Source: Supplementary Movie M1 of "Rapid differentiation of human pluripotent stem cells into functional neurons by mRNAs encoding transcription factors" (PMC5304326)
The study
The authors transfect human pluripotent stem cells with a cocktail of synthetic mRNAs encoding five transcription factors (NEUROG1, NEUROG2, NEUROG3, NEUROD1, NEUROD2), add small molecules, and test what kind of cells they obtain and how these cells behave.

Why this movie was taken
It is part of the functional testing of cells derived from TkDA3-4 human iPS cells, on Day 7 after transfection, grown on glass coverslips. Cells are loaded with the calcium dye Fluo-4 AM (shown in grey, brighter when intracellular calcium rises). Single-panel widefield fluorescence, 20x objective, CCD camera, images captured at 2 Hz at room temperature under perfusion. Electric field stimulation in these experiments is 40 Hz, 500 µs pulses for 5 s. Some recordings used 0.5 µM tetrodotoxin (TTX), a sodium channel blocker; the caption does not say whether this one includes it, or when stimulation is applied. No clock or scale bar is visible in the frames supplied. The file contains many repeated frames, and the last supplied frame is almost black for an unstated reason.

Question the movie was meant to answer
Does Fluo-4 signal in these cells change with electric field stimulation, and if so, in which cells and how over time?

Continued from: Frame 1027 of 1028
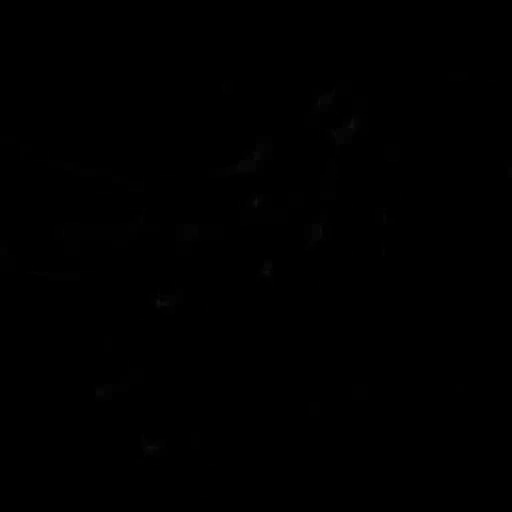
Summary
These cells have neuron-like bodies and long neurites, and they behave as expected of cells with working calcium entry and clearance. Depolarisation probably opens voltage-gated calcium channels along bodies and neurites; pumps, exchangers and stores then remove the calcium. There is no clock, but new images appear about every four file frames, so at 2 Hz four frames are about 0.5 s.

The cells were quiet from frame 37 until about frame 79, when most bodies stepped up slightly. By frame 85 most bodies and neurites had brightened strongly, and the rise continued to about frames 119–127. Calcium was falling by frame 205, with a slow tail to about frame 591. A second shared rise began at frame 593, peaked near frame 637 and was declining by frame 731. No third rise followed. Recovery was incomplete: most bodies and the looping process stayed above their first resting level. The darkening from about frame 999 is a video fade.

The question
Fluo-4 signal clearly rises twice, and stimulation is the likeliest cause, though no marker shows when pulses were given. Each rise lasts about 44 frames, or 5–6 s, close to the 5 s train, and the starts are 514 frames, about 64 s, apart. Two abrupt, shared rises of matching length, with quiet between, are hard to explain by spontaneous bursts.

Nearly all cells take part in the first response, including the dim looping-process cell, which doubles at once. The teardrop-to-blocky process rises at the same pace along its length. Fast neurites lose half their rise in about 4 s; the oval cell's processes take about 15 s and the looping process more than 25 s. Most bodies reach the display limit at the peaks, so their full size is unreadable, but they lay below it at rest. TTX status, sodium spikes and synapses remain unresolved.

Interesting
First, repetition changes cells in opposite directions. The looping-process cell rises two to three times as much the second time, and the small cell above the blocky one also rises more. The oval cell rises less than half as much, the right-hand teardrop cell is weak, and the lower teardrop cell hardly responds. The blocky, paired and topmost cells are about unchanged. I am fairly sure of the differences, less of their size because of clipping. Repeated trains at lower exposure, with unclipped ΔF/F and varied intervals, would test incomplete channel recovery against changed thresholds.

Second, clearance speed varies widely between cells. Buffering, store release or mitochondrial return could explain the slow ones. I am sure of the difference but not its cause. Thapsigargin, and separately a mitochondrial uptake blocker, would help.

Third, the looping-process cell has a thick process, a sheet-like spread around its bend, a prompt first response and slow recovery. It may be an incompletely converted cell, a different cell type or an unhealthy neuron. This is a guess; post-recording staining for TUBB3, MAP2 and pluripotency markers, with a viability dye, would help.

